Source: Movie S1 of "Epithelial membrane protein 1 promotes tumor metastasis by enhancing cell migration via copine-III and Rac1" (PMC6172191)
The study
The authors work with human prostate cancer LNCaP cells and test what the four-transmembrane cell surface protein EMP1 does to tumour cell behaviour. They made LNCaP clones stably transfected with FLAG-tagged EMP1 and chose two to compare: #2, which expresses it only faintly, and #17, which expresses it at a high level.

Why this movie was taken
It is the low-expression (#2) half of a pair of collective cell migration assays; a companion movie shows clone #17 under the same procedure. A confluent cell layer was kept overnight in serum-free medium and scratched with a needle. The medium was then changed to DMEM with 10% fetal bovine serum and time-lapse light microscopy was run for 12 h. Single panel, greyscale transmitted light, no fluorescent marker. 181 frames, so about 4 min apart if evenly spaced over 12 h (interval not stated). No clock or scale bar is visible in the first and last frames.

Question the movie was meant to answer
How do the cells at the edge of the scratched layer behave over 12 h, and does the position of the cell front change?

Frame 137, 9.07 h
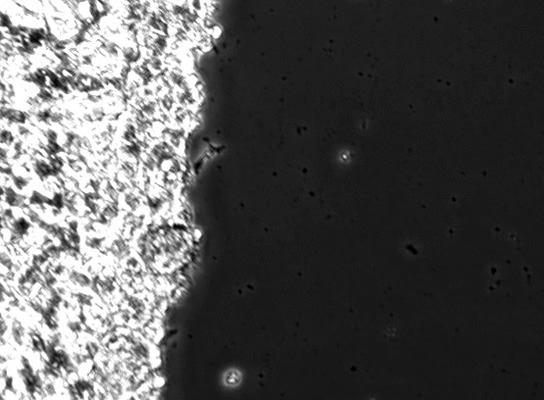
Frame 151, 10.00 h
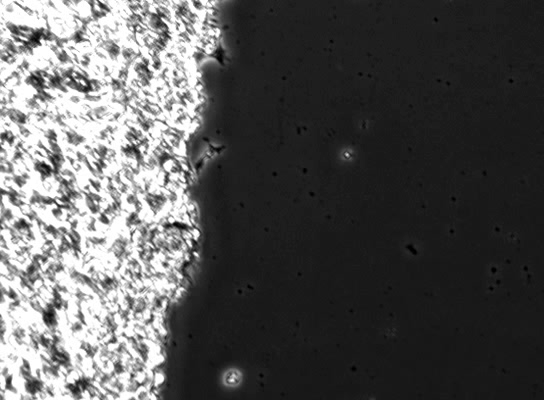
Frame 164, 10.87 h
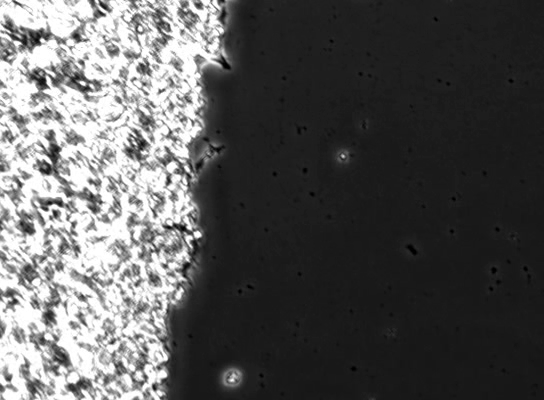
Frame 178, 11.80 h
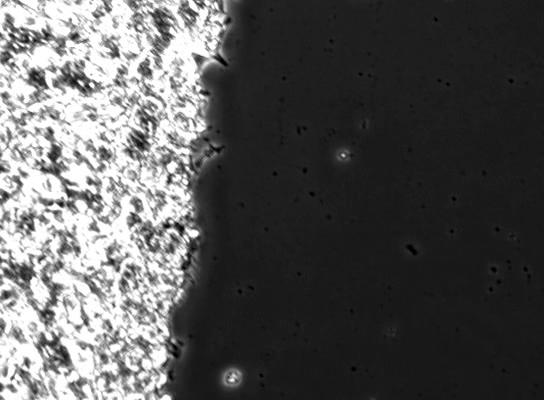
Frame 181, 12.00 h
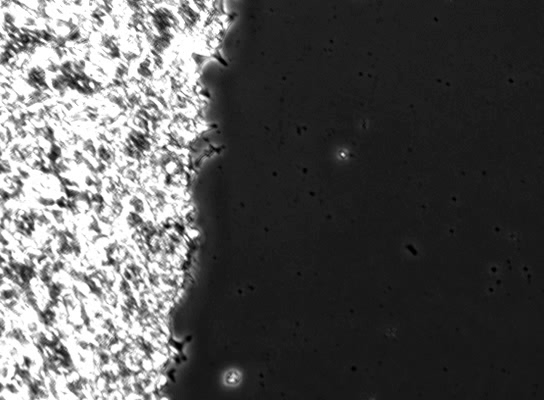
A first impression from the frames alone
Late, accelerating appearance of dark, branched edge processes at several separate sites. Seen: after hours without large processes, a dark rod grows at the notch from about 8.8 h. Another forms at the uppermost edge after about 10.4 h. Several more appear within about 0.7 h after 11.3 h and are still growing when the movie stops. Inference: near-coincident onset at sites that do not touch suggests a shared slow change, such as serum-induced gene expression, matrix deposition or recovery from starvation, rather than a local trigger. The same kind of body marks the advancing edge of clone #17, so low EMP1 may delay the programme rather than abolish it.

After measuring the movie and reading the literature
Sluggish cancer cell edge reaches out mostly late
In one film of a scratched layer of low-EMP1 prostate cancer cells, six of seven sites with dark, shape-changing edge bodies started after 8.7 hours and one started within about the first hour, while the single high-EMP1 film also became more active late.

Cells at a scratched edge have to flatten and push out processes before they crawl. What cannot be tested here comes first: there is one field per clone, no actin, adhesion or force marker, and the film stops at 12 h.

In the low-EMP1 clone (#2), six of seven sites with dark, shape-changing bodies start after 8.7 h. The notch begins as a nub, becomes a rod and then branches. The uppermost edge follows at 9.9 h. Four more sites start near 11.5 h, two of them in the lowest stretch, branching until the last frame. They change shape as cells do, and focus and stage are stable.

The seventh site goes against the first reader's 'hours without large processes'. The tag, which looked like a stranded remnant, forms a dark arm between about 0.4 and 1.2 h and has a 34-px body beside it at about 5 h. I had left those rows out at first. Outside them, dark area stays below 5 px for nine hours, then averages 32-52 px. The course is not a smooth acceleration: it falls to 11 px near 11.3 h before a last rise over about nine frames. By a strict size rule only three late tracks qualify.

The high-EMP1 clone (#17) does not give a clean contrast. It has more processes, some early, and its front advances. Yet its dark area also rises about fivefold, mostly after 7 h, and only one of seven large tracks is from the first hour. The paper's blots fit a weaker drive in #2: little P-Src after serum, less active Rac1, less Vav2 signalling. They do not test timing over hours.

A late rise in rate is therefore seen; a shared clock is not. The last cluster of onsets is within what a rising rate would give (P 0.05 to 0.24). The margin recoils about 7 px by 4.7 h, then creeps out for four hours before the notch body. Gradual local recovery of spreading is my preferred cause, and it is inference. The late rise in both films leaves time since serum or wounding open.

The paper says #2 'hardly moved' and shows the 12 h frame without marking these bodies. The nearest known case is the quiet stage, then discrete leaders, at MDCK wound margins, under an hour long. What is left is a slow case of a known kind, and a caution about a 12 h end-point. Several fields filmed to 36 h would decide.

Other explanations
1. Local edge-by-edge recovery of spreading: about 0.5. For: onsets at 8.7, 9.9 and about 11.5 h; creep begins at 4.7 h; the tag site went its own way within the first hour or so. Against: does not by itself explain about four sites starting near 11.5 h.
2. Shared slow programme since serum or wounding: about 0.3. For: 6 of 7 sites after 8.7 h (P about 0.002 under a constant rate, my arithmetic from the 4e-4 for six of six); a late rise in #17 too. Against: the tag site is early; given the first late onset, four of six within 0.4 h has P=0.053, 0.24 if the two lowest neighbours are merged, 0.10 under a rising rate. Frames were picked by eye after seeing the data, so these P values are lenient.
3. Disturbance near 11.5 h: about 0.1. A bright curved object appears at the bottom in frame 173 as the lowest site starts. Against: distant sites start too, and the notch began 2.8 h earlier.
4. Debris uncovered by the margin: about 0.05. Against: shape change and branching. A static speck lies near the lowest site and may be overrun.
5. Focus or display artefact: below 0.03.

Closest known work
Nearest: PMC6110746 (opened): MDCK margins show no noticeable lamellipodia for about 30-45 min, then discrete leaders emerge, with a second set after about 3 h; also in scratch wounds. Same: a quiet stage, then separate protrusive sites. Differs: cell line, delay, measured traction. Left as new: only the description that in one LNCaP #2 field most large sites start after 8.7 h.
PMC6172191, source (opened in passages): weak migration of #2, no timing.
PMC6893843 (opened): EMP review; passages read give no onset data.
PMC7991799 (opened): frequent scratch sampling including PC-3; no lag result in the passages searched.
PMC5982755 (opened): early calcium signals; not the same event.
PMC10161564 (search result only): SYTL2 and pseudopodia in prostate cancer; not opened.
No paper retrieved in 7 searches times protrusion onset at LNCaP scratch edges.

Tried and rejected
A fixed grey threshold was unequal between movies (backgrounds about 26 and 52), so it was replaced by thresholds relative to background. Leaving out the tag rows as inert was wrong: they hold an early forming arm and a 34-px body, so the claim was cut from 'no large body before 8.7 h' to 6 of 7 sites. The contrast '#17 does so from the first hour' was cut: 1 of 7 large tracks is that early, and it depends on band width. Automatic tracks in #2 mix in small dark pits, so eye-read onsets are kept beside them. A focus jump was rejected. Synchrony beyond a rising rate was not supported.

